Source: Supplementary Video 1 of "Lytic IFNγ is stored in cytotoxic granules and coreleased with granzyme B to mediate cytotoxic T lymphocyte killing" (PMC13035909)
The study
The authors examine where the cytokine IFNγ is held in activated mouse and human cytotoxic T lymphocytes (CTLs), and how, where and when it is released, compared with granzyme B (GzmB), a cargo of cytotoxic granules.

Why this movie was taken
It is the live secretion assay in mouse CTLs. A day 5 effector CTL from a GzmB-mTFP knock-in mouse (GzmB shown in magenta), expressing transfected IFNγ-mCherry (shown in cyan), sits on a glass coverslip coated with anti-CD3 antibody, which makes the cell form a synapse on the glass. In this assay, cells are perfused with buffer containing 10 mM calcium to trigger release. It is imaged by TIRF microscopy, which lights only a thin layer next to the glass. Single two-colour panel; scale bar 2 µm. No clock is printed; the legend says 5 Hz acquisition, the methods say 10 Hz, so real timing is unsure. The main text cites its Movie S1 for a confocal recording with a target cell, but the supplementary legend and the frames fit TIRF.

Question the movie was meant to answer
What happens over time to the IFNγ and GzmB signals at the synapse, and how do the two colours relate to each other?

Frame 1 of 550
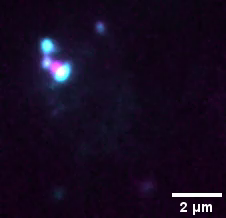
A mouse killer T cell is pressing its synapse onto anti-CD3-coated glass, which engages its T cell receptors as a target cell would. CTLs are known to carry granzyme B with perforin in acidic cytotoxic granules. Receptor signalling and calcium entry bring these to the synapse, where SNARE proteins fuse them with the plasma membrane so that granzyme can enter the target. IFNγ instead acts through receptors on many cells and is often thought to leave by a separate secretory route. The experiment asks whether the cell holds the two cargos together and releases them together once calcium is raised.

The cell has already brought a few organelles to within roughly 100–200 nm of the synaptic membrane, where TIRF can light them. They form a tight cluster with mixed contents: one body about 0.6 µm wide is dominated by IFNγ-mCherry, a smaller neighbour carries both cargos, and a GzmB-mTFP-rich region partly overlaps a second IFNγ-rich body. That overlap could be one compartment with both cargos or two touching organelles that TIRF cannot separate. Fainter puncta elsewhere are probably deeper or less loaded. The compact, bright signals suggest cargo still enclosed, but one frame cannot show whether release has begun.

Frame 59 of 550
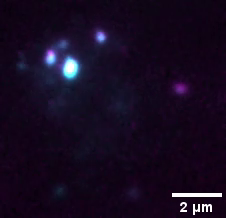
The CTL has fused one granule with its synaptic membrane and released granzyme B, probably with IFNγ, while the IFNγ-rich body touching it stayed full. The GzmB-mTFP-rich granule was intact through frame 29. At frame 30 it had almost gone, inside a GzmB haze reaching 2–3 µm through the cleft between cell and glass, and by frame 31 the haze had cleared, so the event took only about 0.1–0.4 s. Loss of a compact signal with a spreading cloud points to fusion; retreat from the membrane would dim it without a cloud. IFNγ-mCherry at the same spot fell by more than half in that same frame, so this granule probably carried both cargos, although glow from the touching body makes the amount uncertain. No IFNγ cloud appears. Since IFNγ's image trails GzmB's by about a third of a frame on moving granules in this recording, a brief IFNγ cloud could already have cleared.

The overlap I left open now looks like two touching organelles: the survivor keeps both cargos, with its IFNγ rim and mixed core intact. The other IFNγ-dominated body instead faded gradually without a burst, which fits movement deeper into the cell better than sudden release, though slow leakage remains possible. Meanwhile, a GzmB-rich granule has reached the synaptic membrane well away from the cluster and remains there.

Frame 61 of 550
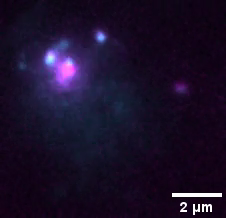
The large body carrying both cargos has now fused with the synaptic membrane, so the CTL is releasing IFNγ and granzyme B from what looks like one organelle. It was intact at frame 60. One frame later, within 0.1–0.2 s, most of its compact IFNγ-mCherry has gone and an IFNγ haze reaches about 4 µm along the cleft, mostly beneath the cell. GzmB-mTFP is still concentrated at the site, about 1 µm across with a tail to about 2 µm. Retreat into the cell would have dimmed both signals without making clouds.

The wider IFNγ cloud need not mean that IFNγ escapes faster. On moving granules the IFNγ image trails the GzmB image by about a third of a frame, so the two channels were probably taken in turn, GzmB first, and IFNγ had longer to spread. Nor can this signal test binding of granzyme to the granule matrix, because in this knock-in mouse mTFP is largely cut from GzmB inside granules [PMC7375811]. A small mixed spot remains at the edge, either leftover cargo or another organelle.

Neighbouring organelles keep their cargo, so fusion is triggered one organelle at a time.

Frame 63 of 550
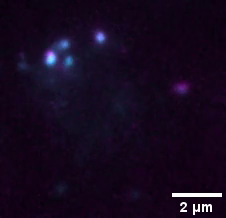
The CTL has now emptied the fused organelle of both cargos. At frame 62 the bright GzmB-mTFP body and its halo are already gone except for a trace, and the IFNγ haze has fallen back to about its earlier level too, as expected if both proteins diffuse away through the cleft. Such quick clearance suggests a wide opening and mostly soluble cargo. The one-frame difference between the two signals is what capturing the channels in turn would produce, so no difference in release order needs to be invoked.

The small spot beside the release site persists as compact IFNγ-mCherry with little GzmB. Its stability after the burst favours a separate, intact IFNγ-rich organelle over leftover cargo, and its earlier mixed look probably came from GzmB light next door. The remaining neighbours stay loaded, including the distant GzmB granule, while one IFNγ-containing organelle brightens modestly, perhaps approaching the membrane.

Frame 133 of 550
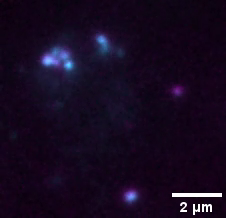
The CTL is now restocking and rearranging organelles at its synapse, with no cargo cloud in any frame over roughly 7–14 s. Near the synapse edge opposite the cluster, two organelles brighten between frames 86 and 110, and both carry IFNγ-mCherry and GzmB-mTFP. Their rise while still compact suggests delivery from deeper in the cell, probably by motors along microtubules. One stays; the other starts to dim by frame 122, shifts about 0.3 µm and is gone by frame 128. Moving while fading, without a cloud like those of the earlier fusions, fits retreat better than release.

The distant GzmB granule brightens, nearly disappears between about frames 102 and 118, then returns with little IFNγ. That reversible dimming fits movement toward and away from the membrane, so arrival there does not commit a granule to fusion.

Within the cluster, organelles shift and separate into several differently loaded bodies. The IFNγ-rich spot beside the former release site persists and brightens, supporting a separate, intact organelle. The neighbouring mixed organelle now looks elongated and poorer in GzmB, perhaps because overlapping organelles are moving apart.

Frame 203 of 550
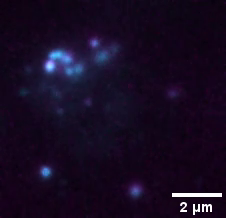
The CTL keeps bringing organelles to its synapse and drawing them back, with no cargo cloud in any frame over another 7–14 s. By frame 145 a compact granule rich in both GzmB-mTFP and IFNγ-mCherry lights up at the tip of the elongated body near the cluster. It then sits apart from its IFNγ-rich neighbour, supporting two separate organelles. From about frame 164 it flickers, dropping to a fraction of its brightness and recovering within two to ten frames, with both cargos rising and falling together. A fused granule could not refill like this, so it is probably bobbing toward and away from the membrane while still loaded. The distant GzmB granule peaks around frames 145–156, then fades over several seconds, again likelier retreat than fusion, though bleaching may contribute.

An organelle reappears by frame 145 within about 0.3 µm of where the mixed one was lost, probably the same one returning. It shows both cargos by frame 150, vanishes around frames 166–170, then returns about 0.5 µm away. In the cluster, the differently loaded bodies rearrange into an arc, and one IFNγ-rich body resolves into two, by separation or fission. Even with calcium raised, loaded organelles evidently spend many seconds near the membrane without fusing.

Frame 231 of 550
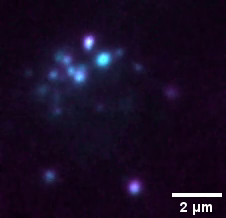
The CTL is bringing two differently loaded organelles closer to the synaptic membrane. In the cluster, an IFNγ-rich body with little detectable GzmB brightens steadily from about frame 212, becoming compact and the brightest IFNγ-mCherry source by frame 231. Beside it, the flickering granule that carries both cargos also brightens, through repeated dips, particularly in GzmB-mTFP. Neither sheds a cloud, and the rise takes seconds, so approach to the membrane explains it better than fusion. Two such neighbours suggest that IFNγ travels both with GzmB and largely apart from it, perhaps in a separate carrier, although weak GzmB could go undetected.

At the far side of the cluster, the bright mixed granule dims between frames 212 and 218, over about 0.6–1.2 s, drifting about 0.2 µm and leaving a weaker spot with both cargos that then holds steady. The fall is stepwise, with no cloud in any frame, whereas fusion empties a granule in a single frame, so retreat is the likelier reading. The mixed granule at the opposite edge gains GzmB signal, while the organelle near it weakens, so each one approaches or withdraws independently.

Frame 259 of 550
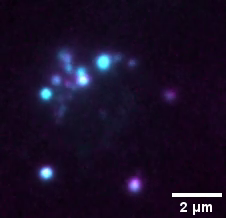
The CTL has lost one granule carrying both cargos from its synapse while bringing others closer to the membrane. The mixed granule beside the bright IFNγ-rich body, which has been flickering, is bright at frame 241, falls by about half in both signals at 242–243, recovers most of them at 244, then dims again with its IFNγ-mCherry displaced at 245 and is gone by 246. A granule that had emptied could not brighten again, and no cloud appears in any frame, so it was most likely carried away from the membrane still loaded. The offset between its two signals at 245 is what a moving granule shows when the channels are taken in turn. A small release after 244 cannot be strictly excluded.

The IFNγ-rich body next to it stays full. At the cluster's outer edge, another organelle with little detectable GzmB brightens over 2–3 s into a compact IFNγ-mCherry source, probably approaching the membrane. The isolated organelle away from the cluster brightens, dips and recovers with clear GzmB as well as IFNγ, so it carries both; its GzmB may be under-lit when it lies deeper.

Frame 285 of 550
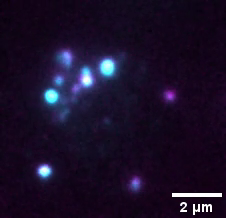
The CTL is holding its most heavily IFNγ-loaded organelles at the synaptic membrane without releasing them. The largest brightens further and looks broader, probably from closer approach or flattening against the membrane, while a faint extension on its outer side, perhaps a tubule or a trailing neighbour, fades by frame 285. Its core now shows some GzmB-mTFP along with IFNγ-mCherry, so my reading of it as an organelle with little GzmB needs correcting: it probably carries both in an IFNγ-heavy ratio, though channel bleed-through could contribute. The outer-edge IFNγ-rich body remains compact with GzmB barely detectable, so loading still appears to vary.

Away from the cluster, the GzmB-rich granule brightens again by frame 285, another probable re-approach. The mixed granule at the opposite edge dims mainly between frames 281 and 285, within about 0.4–0.8 s. It falls stepwise to a compact spot that keeps both cargos, and no frame shows a cloud, so small retreat from the membrane is likelier than release.

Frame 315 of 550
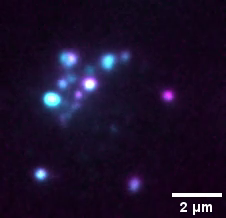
The CTL is exchanging which organelles lie closest to its synaptic membrane, again with no cargo cloud in any frame over about 3–6 s. The mixed granule in the middle of the cluster dims until frame 299, its GzmB-mTFP falling by nearly half and its IFNγ-mCherry less, then brightens strongly in both within about six frames. That recovery shows it kept its cargo and had only moved away from the membrane. Its IFNγ-rich partner fades meanwhile, showing two organelles that move independently.

The largest IFNγ-rich body dims slowly, probably withdrawing, and its GzmB core disappears from view. The outer-edge IFNγ-rich body instead brightens, broadens and gains an apparent GzmB core. GzmB thus shows in these bodies mainly when they are brightest, as expected if both carry a little GzmB seen only near the membrane; bleed-through from intense mCherry would look the same. The faint extension I described returns as a separate small spot, favouring a neighbouring organelle over a tubule.

At the cluster's far end, an IFNγ-rich organelle and a mixed one brighten side by side. The distant GzmB granule also brightens, still with little IFNγ.

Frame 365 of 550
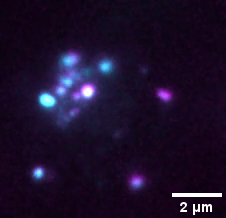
The CTL is holding two heavily loaded organelles at its synaptic membrane without releasing them, and no cargo cloud appears in the sampled frames over 5–10 s. The outer-edge IFNγ-rich body and the cluster's mixed granule both stay bright, the latter drifting only about 0.3 µm. Though both are intense in IFNγ-mCherry, only the mixed granule has strong GzmB-mTFP, so depth or bleed-through alone cannot easily explain the difference: their loading probably differs. The distant granule, with GzmB but little IFNγ, may predate expression of the transfected IFNγ.

Other organelles shift independently. Around frames 332–340 the mixed granule at the opposite edge gains GzmB signal, loses it by 348 and partly regains it by 365. The pair at the cluster's far end dims until frame 357, then partly recovers. Such reversals fit small movements toward and away from the membrane. The distant granule dims, then looks elongated, perhaps from movement or an overlapping neighbour. Continued holding suggests that proximity and raised calcium are not sufficient for fusion, perhaps because few organelles are primed.

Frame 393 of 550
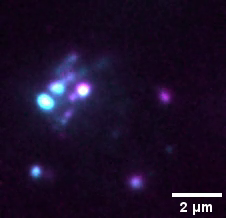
The CTL is withdrawing some organelles from its synaptic membrane while holding or advancing others, with no cargo cloud in the sampled frames over about 3–6 s. The IFNγ-rich body set apart from the cluster, on the side facing the distant GzmB granule, fades steadily from frame 365 and is almost gone by 388. A decline spread over more than 20 frames suggests retreat rather than a burst like the earlier one, though slow leakage remains possible. The pair at the cluster's far end also dims and stretches into a faint streak, perhaps organelles moving deeper along a shared track.

Beside the outer-edge body, two small, differently loaded organelles draw together until they form one bright compact body, mainly IFNγ-mCherry with GzmB-mTFP at one side. They may have fused with each other, but stacking or one masking the other would look the same. The outer-edge body and the strong mixed granule stay full. The distant GzmB granule weakens, and a faint IFNγ spot appears elsewhere from frame 384, probably a deeper or lightly loaded carrier.

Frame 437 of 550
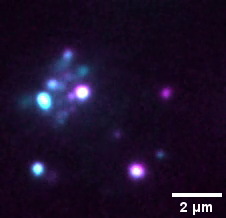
The CTL is again moving a granule that carries both cargos close to its synaptic membrane. The mixed granule at the edge opposite the cluster stays dim until frame 400, then brightens in both GzmB-mTFP and IFNγ-mCherry through frame 437 while drifting about 0.4 µm. Joint brightening over seconds, with the signal still compact, fits approach of one organelle holding both proteins. Its earlier dimming was therefore probably retreat with little cargo lost. The isolated IFNγ-rich organelle at that edge also brightens by about frame 415, then holds. No cargo cloud appears in any frame over about 4–9 s.

Beside the outer-edge body, the apparent merger comes apart: the IFNγ-rich part fades gradually between frames 413 and 422, leaving a smaller mixed spot on its former GzmB side. This favours two overlapping organelles over organelle–organelle fusion. A fade spread over about ten frames without a cloud points to retreat of the IFNγ-rich one rather than release. Faint IFNγ patches emerge near the cluster, probably deeper carriers; the strong mixed granule and outer-edge body stay loaded.

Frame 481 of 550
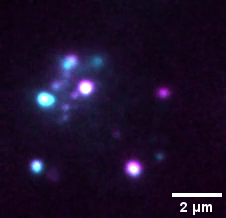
The CTL is still rearranging loaded organelles at its synaptic membrane without releasing them, with no cargo cloud in any frame over roughly 4–9 s. The outer-edge IFNγ-rich body stays full while its long axis turns progressively from across to nearly along the line toward the strong mixed granule. Its ends turn together, fitting one elongated organelle, or two held tightly together, pulled by motors or jostled by neighbours.

On the cluster side farthest from the isolated organelles, a trailing IFNγ-mCherry smear draws in beside a mixed spot. By frame 474 they form a bright pair, with IFNγ-rich and GzmB-containing sides still distinct, so this looks like two organelles approaching the membrane together rather than mixing contents.

The small mixed spot beside the outer-edge body dims between frames 452 and 459, and a faint streak of both cargos links its site to that pair. The streak and the lack of a cloud favour retreat or lateral movement over fusion. A weak IFNγ carrier fades near the mixed granule; one appearing farther out by 481 may be the same carrier.

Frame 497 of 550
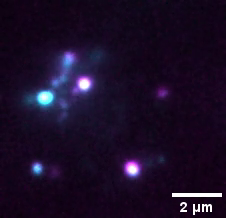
The CTL is drawing the recently arrived pair back from its synaptic membrane while keeping its brightest organelles loaded, with no cargo cloud in the sampled frames over about 1.6–3.2 s. The pair is bright until frame 486, then dims and stretches, its IFNγ-mCherry side losing more. The gradual loss without a halo favours retreat over fusion, though slow leakage remains possible. The streak trailing from it toward the outer-edge body resolves into small spots carrying both cargos, which could be carriers lined up on one microtubule or a beaded tubule between organelles.

The outer-edge body looks rounder as it continues to turn, and a faint IFNγ extension persists on its outer side from frame 484. Staying local while the body remains bright, this is more likely a deeper neighbour or tubule than released cargo. The distant GzmB granule fades steadily, probably by withdrawal, though bleaching may contribute. The two strong mixed granules hold their cargo, whereas weak IFNγ carriers flicker nearby.

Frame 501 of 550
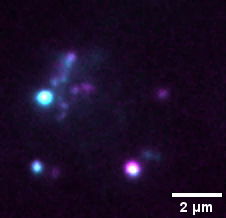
The CTL has fused the cluster's strong mixed granule with its synaptic membrane, after holding it brightly loaded there since about frame 305, some 20–40 s. In human CTLs, granules that fuse stay at the membrane for 28.5 s on average beforehand [PMC4546685], so such a wait is ordinary. The granule is intact at frame 498. By 499 its compact IFNγ-mCherry is gone, while some GzmB-mTFP remains at the site inside a cloud reaching 2–3 µm along the cleft. The cloud has cleared by frame 500, so this is release, not retreat.

A much fainter IFNγ haze spreads around the same site in frame 499 only, so one granule released both cargos. IFNγ again seems further dispersed than GzmB, as expected if its image is taken slightly later in each frame. A weak GzmB spot persists, slightly offset: retained cargo or a granule previously hidden by glare.

The outer-edge IFNγ-rich body and the opposite mixed granule stay full, showing that fusion still triggers individually.

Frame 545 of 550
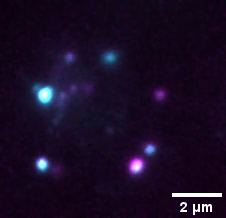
The CTL is bringing fresh carriers to its synaptic membrane after the last fusion, with no further cargo cloud in any frame over about 4–9 s. An organelle with IFNγ-mCherry but no detectable GzmB-mTFP emerges apart from the cluster and strengthens through frame 545, probably approaching from deeper. Beside the opposite mixed granule, the weak IFNγ smear is a compact spot by frame 508 and later shows GzmB too. The mainly IFNγ-loaded organelle at that edge likewise gains GzmB by frame 538, so apparent IFNγ-only carriers may simply have GzmB too dim to see until they come close.

At the last release site, the weak GzmB spot fades only slowly, long after the cloud cleared, favouring a separate granule or bound residue over freely soluble cargo. The small carriers near the outer-edge body mostly disappear between frames 530 and 538 without a cloud, so retreat is likely. That body and the opposite mixed granule remain loaded, so release stays sparse.

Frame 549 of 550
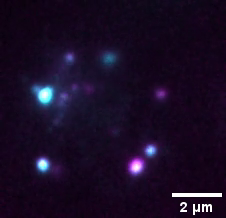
The CTL ends the recording with its main organelles still loaded and no release. These frames are consecutive over about 0.4–0.8 s, so a burst like the earlier ones, whose clouds lasted about one frame, should have shown. The isolated carrier with IFNγ-mCherry but no detectable GzmB-mTFP dims modestly without a halo, so its approach has paused or slightly reversed. The small carrier beside the opposite mixed granule brightens slightly and stays compact, with both cargos.

Across the movie, three organelles clearly fused, at frames 30, 61 and 499. GzmB made a cloud each time and IFNγ was lost from the same spot in the same frame, with a strong IFNγ cloud at 61, a faint one at 499 and none caught at 30. No release of IFNγ alone was caught, and the granule lost at frames 241–246 most likely retreated. IFNγ can therefore leave at the synapse with GzmB, but loading varies: the outer-edge IFNγ-rich body stayed loaded for hundreds of frames, so whether such organelles belong to the same granule class, or can fuse here, remains open.

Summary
Mouse CTLs engaging anti-CD3 form a synapse, bring organelles to it, and release cargo when an organelle fuses with the plasma membrane. This cell kept differently loaded organelles near the membrane: some carried both IFNγ-mCherry and GzmB-mTFP, some were IFNγ-heavy, and one was GzmB-rich with little IFNγ. Most drifted, brightened and dimmed over seconds, or flickered within a few frames, fitting movement toward and away from the membrane.

Release was sparse and occurred one organelle at a time. Only three fusions made a cloud, at frames 30 (3–6 s), 61 (6–12 s) and 499 (50–100 s), and each cloud cleared within about a frame. The first was a GzmB-rich granule that also lost IFNγ, the second a large body with both cargos, and the third a mixed granule held brightly at the membrane since about frame 305. Another mixed granule left at frames 241–246, but it dimmed and re-brightened first and made no cloud, so it most likely retreated. Neighbours stayed loaded, and the recording ended (55–110 s) with several bright organelles still at the synapse.

The published version of this assay alternates two lasers at 10 Hz [PMC7375811], which would give five two-colour frames per second. If so here, the legend and methods agree and the longer times apply.

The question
The movie largely answers it for one cell. The two signals often share an organelle and move together (frames 164–244, 299–305, 400–437), and at each fusion both left the same spot in the same frame. Frame 61 shows this best, with IFNγ and GzmB clouds from one site. Frame 499 adds a faint IFNγ cloud. At frame 30 IFNγ was lost without a visible cloud, and overlap with a neighbour makes its amount uncertain. In earlier work, a subset of IFNγ lay in GzmB-positive granules of such CTLs [PMC12295074]. Loading varies, however, and the IFNγ-heavy outer-edge body never fused. No IFNγ-only release was seen in any frame, but a very small or very fast one could escape detection. One cell expressing transfected IFNγ cannot show how much IFNγ leaves by other routes.

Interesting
1. IFNγ looked more dispersed than GzmB in all three fusions. This probably reflects timing, not biology: on moving granules the IFNγ image trails the GzmB image by about a third of a frame, as if the channels were taken in turn. Confidence is moderate. The mTFP tag is also largely cut from GzmB inside granules [PMC7375811], so it cannot report how granzyme itself unbinds. Simultaneous two-camera TIRF, with a tag that stays on GzmB, would settle whether the cargos escape together.

2. A mixed granule stayed bright for about 20–40 s before fusing, and others never fused, so proximity and raised calcium seem insufficient. This is usual: fusing granules in human CTLs dwelt 28.5 s on average and moved no differently from those that failed [PMC4546685]. Priming could be limiting. The holding is clear; the cause is a guess. Calcium imaging with labelled SNAREs, or Munc13-4-deficient CTLs, would test it.

3. The cargo ratio differed strongly between equally bright neighbours, such as the IFNγ-heavy outer-edge body and the mixed granule (frames 315–481). CTLs have single-core and multi-core granules that differ in size and composition and both fuse [PMC8873490]; the organelles here could be such classes, or granules of one class filled at different times. Confidence in unequal loading is moderate, as depth and overexpression distort it. Endogenous IFNγ staining with perforin, LAMP1 and the multi-core marker thrombospondin-1, by super-resolution or correlative electron microscopy, plus timed pulse-labelling of IFNγ, would distinguish them.

